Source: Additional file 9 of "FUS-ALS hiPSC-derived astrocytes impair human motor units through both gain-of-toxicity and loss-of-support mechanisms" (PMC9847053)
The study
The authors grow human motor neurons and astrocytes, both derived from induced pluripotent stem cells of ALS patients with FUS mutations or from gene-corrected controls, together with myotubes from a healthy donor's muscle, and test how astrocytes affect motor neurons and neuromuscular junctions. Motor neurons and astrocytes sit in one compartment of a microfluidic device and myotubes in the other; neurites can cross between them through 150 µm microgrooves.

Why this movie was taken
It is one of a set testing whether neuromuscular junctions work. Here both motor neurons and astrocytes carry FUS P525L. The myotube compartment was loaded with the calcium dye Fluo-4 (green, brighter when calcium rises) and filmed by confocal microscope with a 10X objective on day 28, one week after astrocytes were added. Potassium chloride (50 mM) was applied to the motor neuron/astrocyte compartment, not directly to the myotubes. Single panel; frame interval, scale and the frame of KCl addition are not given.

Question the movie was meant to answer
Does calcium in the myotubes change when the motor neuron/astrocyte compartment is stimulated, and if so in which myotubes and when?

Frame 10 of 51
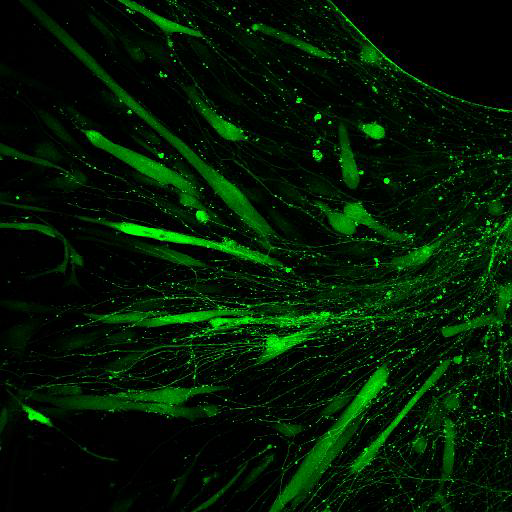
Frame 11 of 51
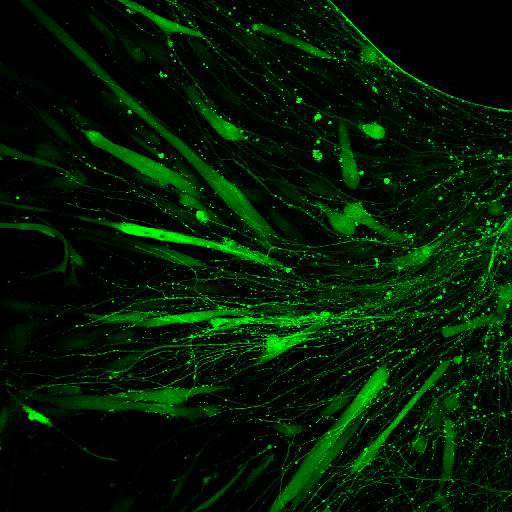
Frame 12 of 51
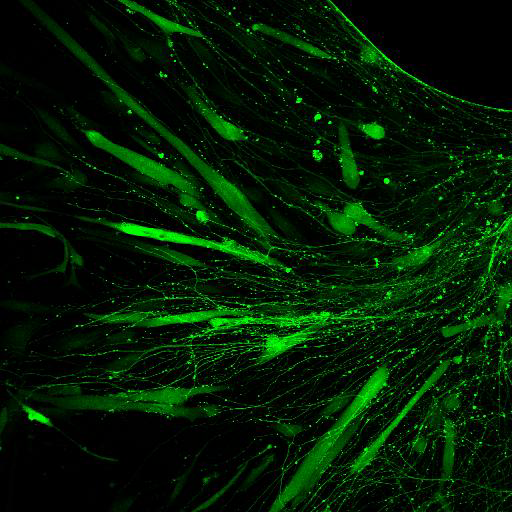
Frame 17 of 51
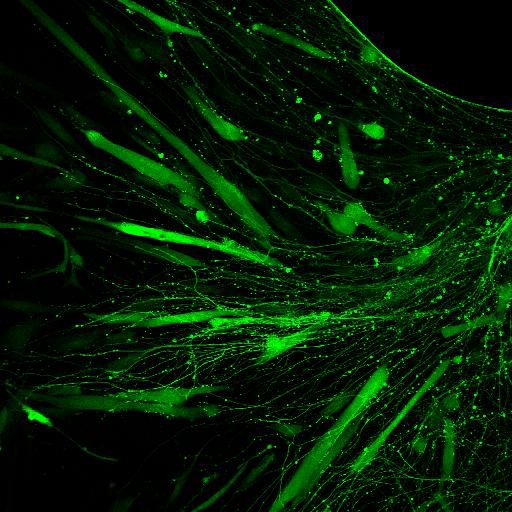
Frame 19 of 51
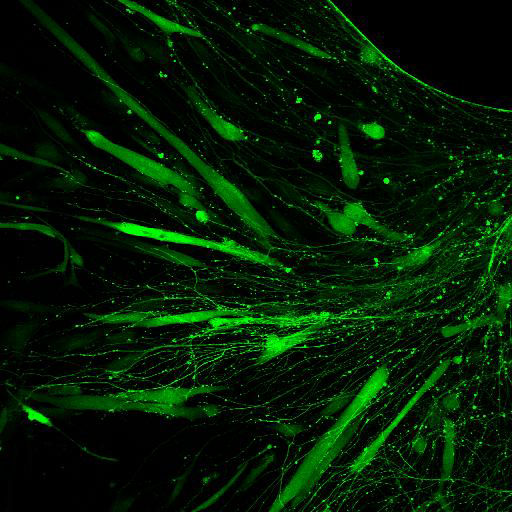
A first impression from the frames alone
Both muscle transients begin while axonal calcium is declining, not during its rise. Frames: the processes brighten from frame 10. The central myotube jumps at frame 22 and the slender lower one at frame 34, each within one frame, followed by recovery. No myotube visibly jumps during the axonal rise. Established: synaptic delay is milliseconds, and strong sustained potassium can inactivate sodium channels and stop spiking. Inference: the axons may have been in depolarisation block during the surge and fired sparsely while repolarising, giving rebound transmission. Spontaneous myotube release is the main alternative.

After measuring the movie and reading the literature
Two late muscle flashes, timing fits chance
Two muscle cells flash after the nerve-fibre calcium signal has passed its peak, but two flashes are too few to show a link, and in four of five sister films muscle cells flash during the nerve-fibre rise, so rebound signalling during recovery is not supported.

The tests that would settle the cause are missing: there is no receptor block, voltage recording, long unstimulated baseline or potassium washout. What follows is timing only.

Motor axons run among healthy myotubes. After potassium chloride is given to the motor neuron side, axonal calcium rises from frame 10, peaks near frame 15 and fades. Distal fibres rise later, as a true response would. Two myotubes make abrupt jumps, at frames 22 and 34, and recover over about eight frames. Both come after the axonal peak and none was detected in the rise, so the first reader saw correctly.

The focus appears to shift during the film: myotubes away from the fibres dim as the fibres brighten at frames 10-11, and the reverse happens at 19-21. Correcting for this leaves fibres near the first myotube at 64-75% of peak when it fires, though the whole field is still at 83-90%; fibres near the second are at about 40%. The second event is clearly in the decay, the first early in it.

The proposed cause, axons blocked by depolarisation and firing again as they recover, is not supported. Two events placed at random after stimulation would both follow the peak 54-66% of the time. In 4 of 5 sister movies myotubes jump during the rise or at the peak; only 1 of 5 has its first jump in the decay. In 3 of 5, jumps also occur unrelated to the rise, including one myotube in file 11 that fires twice before it. Against a purely spontaneous origin, neither cell here fired in the nine earlier frames, so delayed nerve-evoked transmission stays open. A related FUS study found that curare blocks evoked but not spontaneous myotube activity. High potassium silences cultured cortical neurons, so block is plausible but unseen here.

One side result merits checking by the authors. Their representative curve for this condition (Fig. 6J), read by eye, correlates 0.99 with the neurite signal and 0.43 and 0.03 with the two jumping myotubes. The chosen region may have included axons over a small cell. Against this, the best pixels in the four other movies compared also reach 0.86-0.97, fine detail matches weakly (0.35), and the region used is not stated. It does not bear on group statistics.

The pictures of Supplementary Figures 7-8 and the direct-potassium movie could not be seen.

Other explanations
(a) Delayed or asynchronous nerve-evoked transmission with no special link to recovery, about 28%. For: axons run beside and onto both cells; events follow stimulation. Against: latencies of 12 and 24 frames after axonal onset; no blocker.
(b) Depolarisation block then rebound firing (first reader), about 4%. For: both events are past the peak even after local focus correction; above 10 mM KCl silences cultured cortical neurons while calcium stays raised (PMC7711227). Against: 4 of 5 sister movies have jumps in the rise or at the peak; in file 11 four regions jump at f9-10. Spiking and washout are unmeasured.
(c) KCl leaking to the myotubes, about 2%. For: nothing direct here. Against: two brief events 12 frames apart, neighbours silent. File 10's sustained late rise could be this.
(d) The jumps themselves being focus or video artefacts, about 1%. Against: 19-45% jumps confined to one cell while the focus proxy changes by -0.001 (f22) and +0.010 (f34). Focus may explain M1's foot at f20-21 and M2's low hump at f19-27.

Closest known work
Nearest opened: PMC13759529 (passages): FUS-ALS iPSC motor neuron-myotube device, 10 mM KCl; tubocurarine blocks evoked myotube responses and leaves spontaneous activity in myotube monocultures. Same kind of assay; different dye and dose, and the passages read do not report per-cell timing against axonal calcium. What is left as new here is only the per-cell timing in one movie (2 events), which is not distinguishable from chance.
PMC9847053 (opened): the source assay.
PMC7711227 (opened, passages): KCl above 10 mM stops spiking with sustained calcium in cultured cortical neurons; no neuromuscular rebound in the passages read.
PMC11222430 and PMC9655384: opened, returned passages did not bear on timing. PMC4672046 (abstract only): spontaneous and evoked action potentials in stem-cell-derived myotubes.

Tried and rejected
Lateral drift (0.5 px). Focus as cause of the jumps. A second axonal surge triggering M1: an uptick at f22 within 40 px was gone after tophat filtering and excluding bleed (0.43, 0.41, 0.43 at f21-23). My earlier claim that M1 fires on the axonal plateau: local correction gives 0.64-0.75, so it is withdrawn. Automatic segmentation merged cells with the axon bundle; the jump detector used instead can split one cell into several regions, so regions are not cell counts, and its axonal reference is a median pixel that focus can shift.

